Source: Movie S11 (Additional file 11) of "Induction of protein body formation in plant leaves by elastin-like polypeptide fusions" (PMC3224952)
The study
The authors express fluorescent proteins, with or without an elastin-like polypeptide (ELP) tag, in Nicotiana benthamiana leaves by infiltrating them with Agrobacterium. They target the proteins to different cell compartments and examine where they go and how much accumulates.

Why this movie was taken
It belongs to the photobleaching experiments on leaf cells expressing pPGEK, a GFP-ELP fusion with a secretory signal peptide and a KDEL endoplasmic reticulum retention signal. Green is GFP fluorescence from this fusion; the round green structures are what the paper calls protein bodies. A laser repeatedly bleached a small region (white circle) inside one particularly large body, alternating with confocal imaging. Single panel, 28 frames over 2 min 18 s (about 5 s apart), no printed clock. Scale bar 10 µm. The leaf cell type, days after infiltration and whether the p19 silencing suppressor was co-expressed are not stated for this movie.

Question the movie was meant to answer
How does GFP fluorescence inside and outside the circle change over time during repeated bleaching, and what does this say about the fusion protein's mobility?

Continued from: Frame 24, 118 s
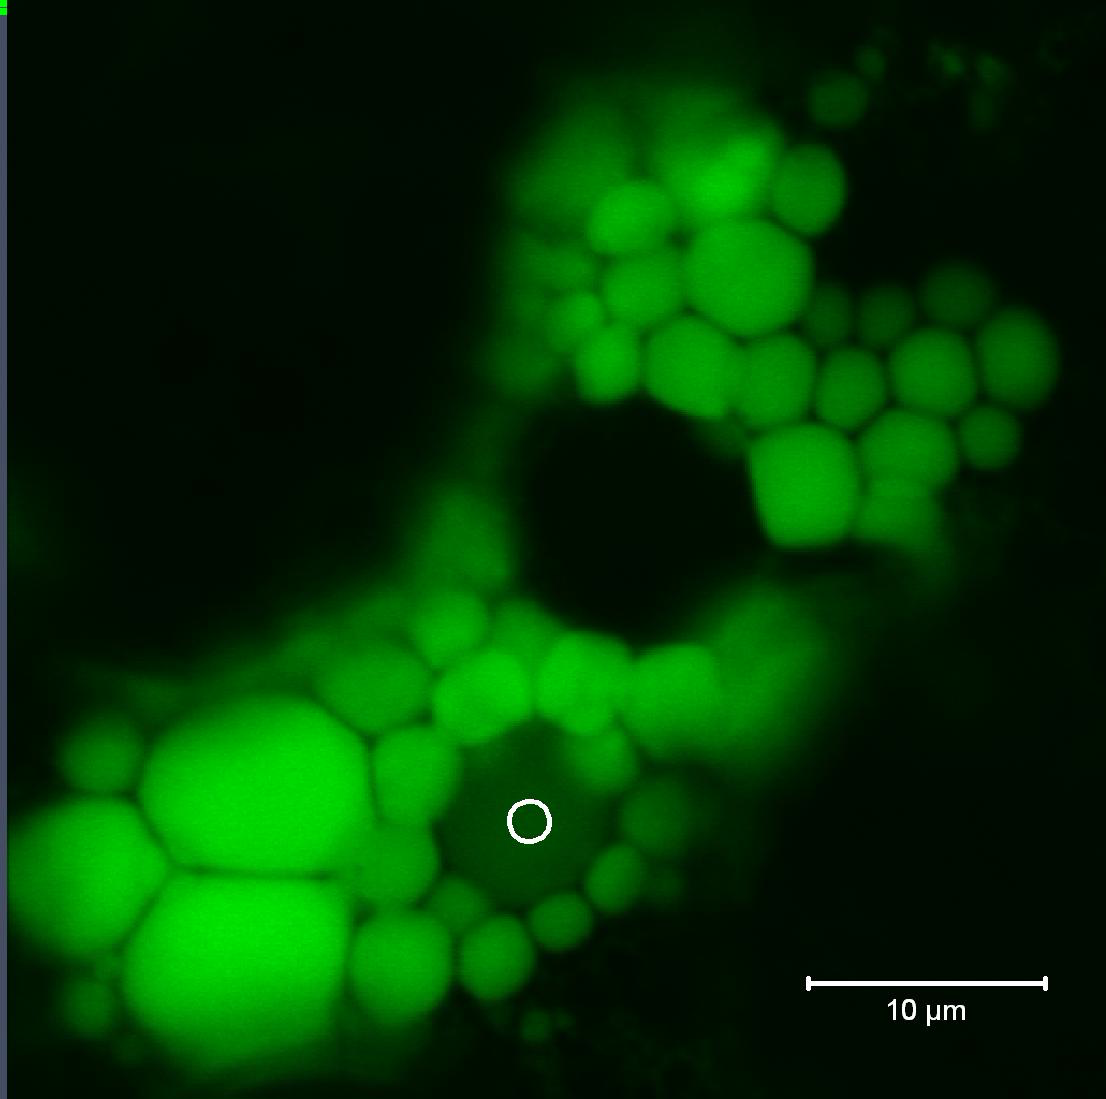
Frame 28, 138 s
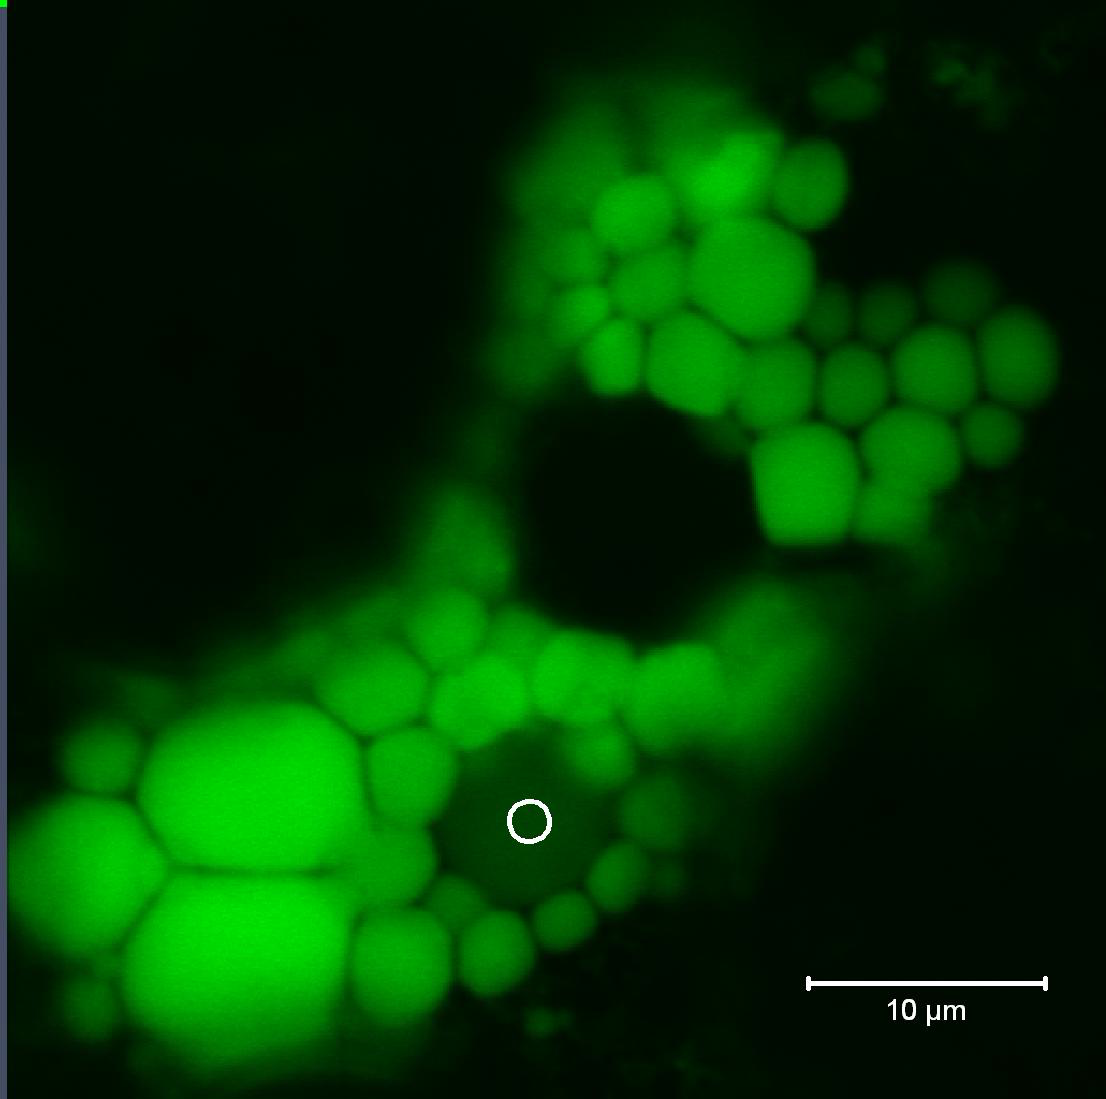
The targeted body ends the series with over two thirds of its fluorescent signal gone, although the laser was aimed only at the small circle. Between 118 and 138 s its lumen still loses about a tenth of what was left and the circle never stands out, so the fusion has stayed mobile and well mixed throughout. The decline has slowed but not reached a plateau. The faint remainder, a little over a quarter, may be residual mobile fusion, a small immobile fraction, light from other depths, or GFP-ELP arriving slowly from outside.

The blurred neighbour toward the GFP-free space regains a sharp outline and brightens by 133-138 s. Bleached GFP would not recover like this, and new synthesis is too slow, so this supports focal drift rather than loss into the target.

The larger touching bodies stay within about 5% of their level at 20 s and separate, without fusing. Small bodies along the target's outer edge end 10 to 20% dimmer, while distant bodies of similar size do not fade. Together this suggests that each body holds GFP-ELP as a concentrated fluid, probably enclosed by its own membrane, with at most slow exchange between them. In other work GFP-ELP passes between bodies within minutes (PMC4876836), so slow exchange is plausible here, but stray bleaching, lost glow from the target and focus are not ruled out.

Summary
The leaf cell sends the GFP-ELP fusion into the ER with a signal peptide and keeps it there with KDEL. In other work, concentrated ELP fusions form protein bodies surrounded by ER membrane (PMC4876836). Here the bodies press into flattened faces but stay divided by thin dark seams, probably membranes with a little cytosol between.

The targeted body is evenly bright and nearly steady from 0 to 20 s, with a loss of about 3% that neighbours share. Bleaching first shows at 26 s. By 36 s the whole lumen has lost a quarter of its signal, although the laser is aimed only at the small circle: GFP-ELP mixes across the body between pulses, so bleaching drains one shared pool. The lumen falls below half by 77 s and to a little over a quarter by 138 s, ever more slowly but without a plateau. Larger touching bodies stay bright, so the fast-mixing pool ends at the body's boundary. Small bodies along its outer edge fade by 10 to 20%, while distant ones of similar size do not. Small neighbours shift, round up and become oval again, probably pushed by cytoplasmic movement, and a small body at the target's rim becomes distinct from 97 s. I saw no fusion or splitting.

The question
Fluorescence falls together inside and outside the circle, in the same proportion, and no lasting dark spot forms. The 36, 77, 97 and 138 s frames show this, with 0 to 20 s as the reference. Most of the fusion is therefore mobile within the body, mixing over about 3.5 µm in roughly 5 s or less, and is not a rigid deposit. Bright larger neighbours argue against imaging bleach or scattered light as the main cause, and show that any exchange with them is far slower than mixing inside.

The movie answers clearly for mobility within the body, and only partly for the rest. It gives no exact diffusion rate. It cannot assign the faint final glow to mobile protein, a small immobile fraction, out-of-focus light or slow resupply. It also cannot say whether the fading of the small neighbours is exchange, stray bleaching, lost glow from the target or focus.

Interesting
1. Tightly pressed bodies with mobile contents do not fuse in 138 s. Bounding membranes probably keep the fluid contents apart; I am fairly confident of the separation, less of its cause. An ER-membrane marker together with electron microscopy would show the boundary in these cells, and hours of imaging would catch rare fusion.

2. The drained body may not be sealed off. The share of its signal lost per image falls from about 9% to 3%, and small neighbours fade locally, both of which slow exchange could produce. In another movie of this study, a single bleached body regained about two fifths of its loss in roughly 100 s, and in other work photoconverted GFP-ELP spread to neighbouring bodies while the source recovered within about 2 min (PMC4876836). I am unsure for this body, because bleaching continued to the end and could hide a slow supply. Stopping the laser and following recovery for many minutes, with and without a synthesis inhibitor, would test this.

3. Large bodies are often brighter than small ones. They might hold more concentrated fusion, but small bodies may only look dimmer because they fill less of the optical section's depth. My confidence is low. Z-stacks corrected for depth, or fluorescence correlation spectroscopy, could compare concentrations.

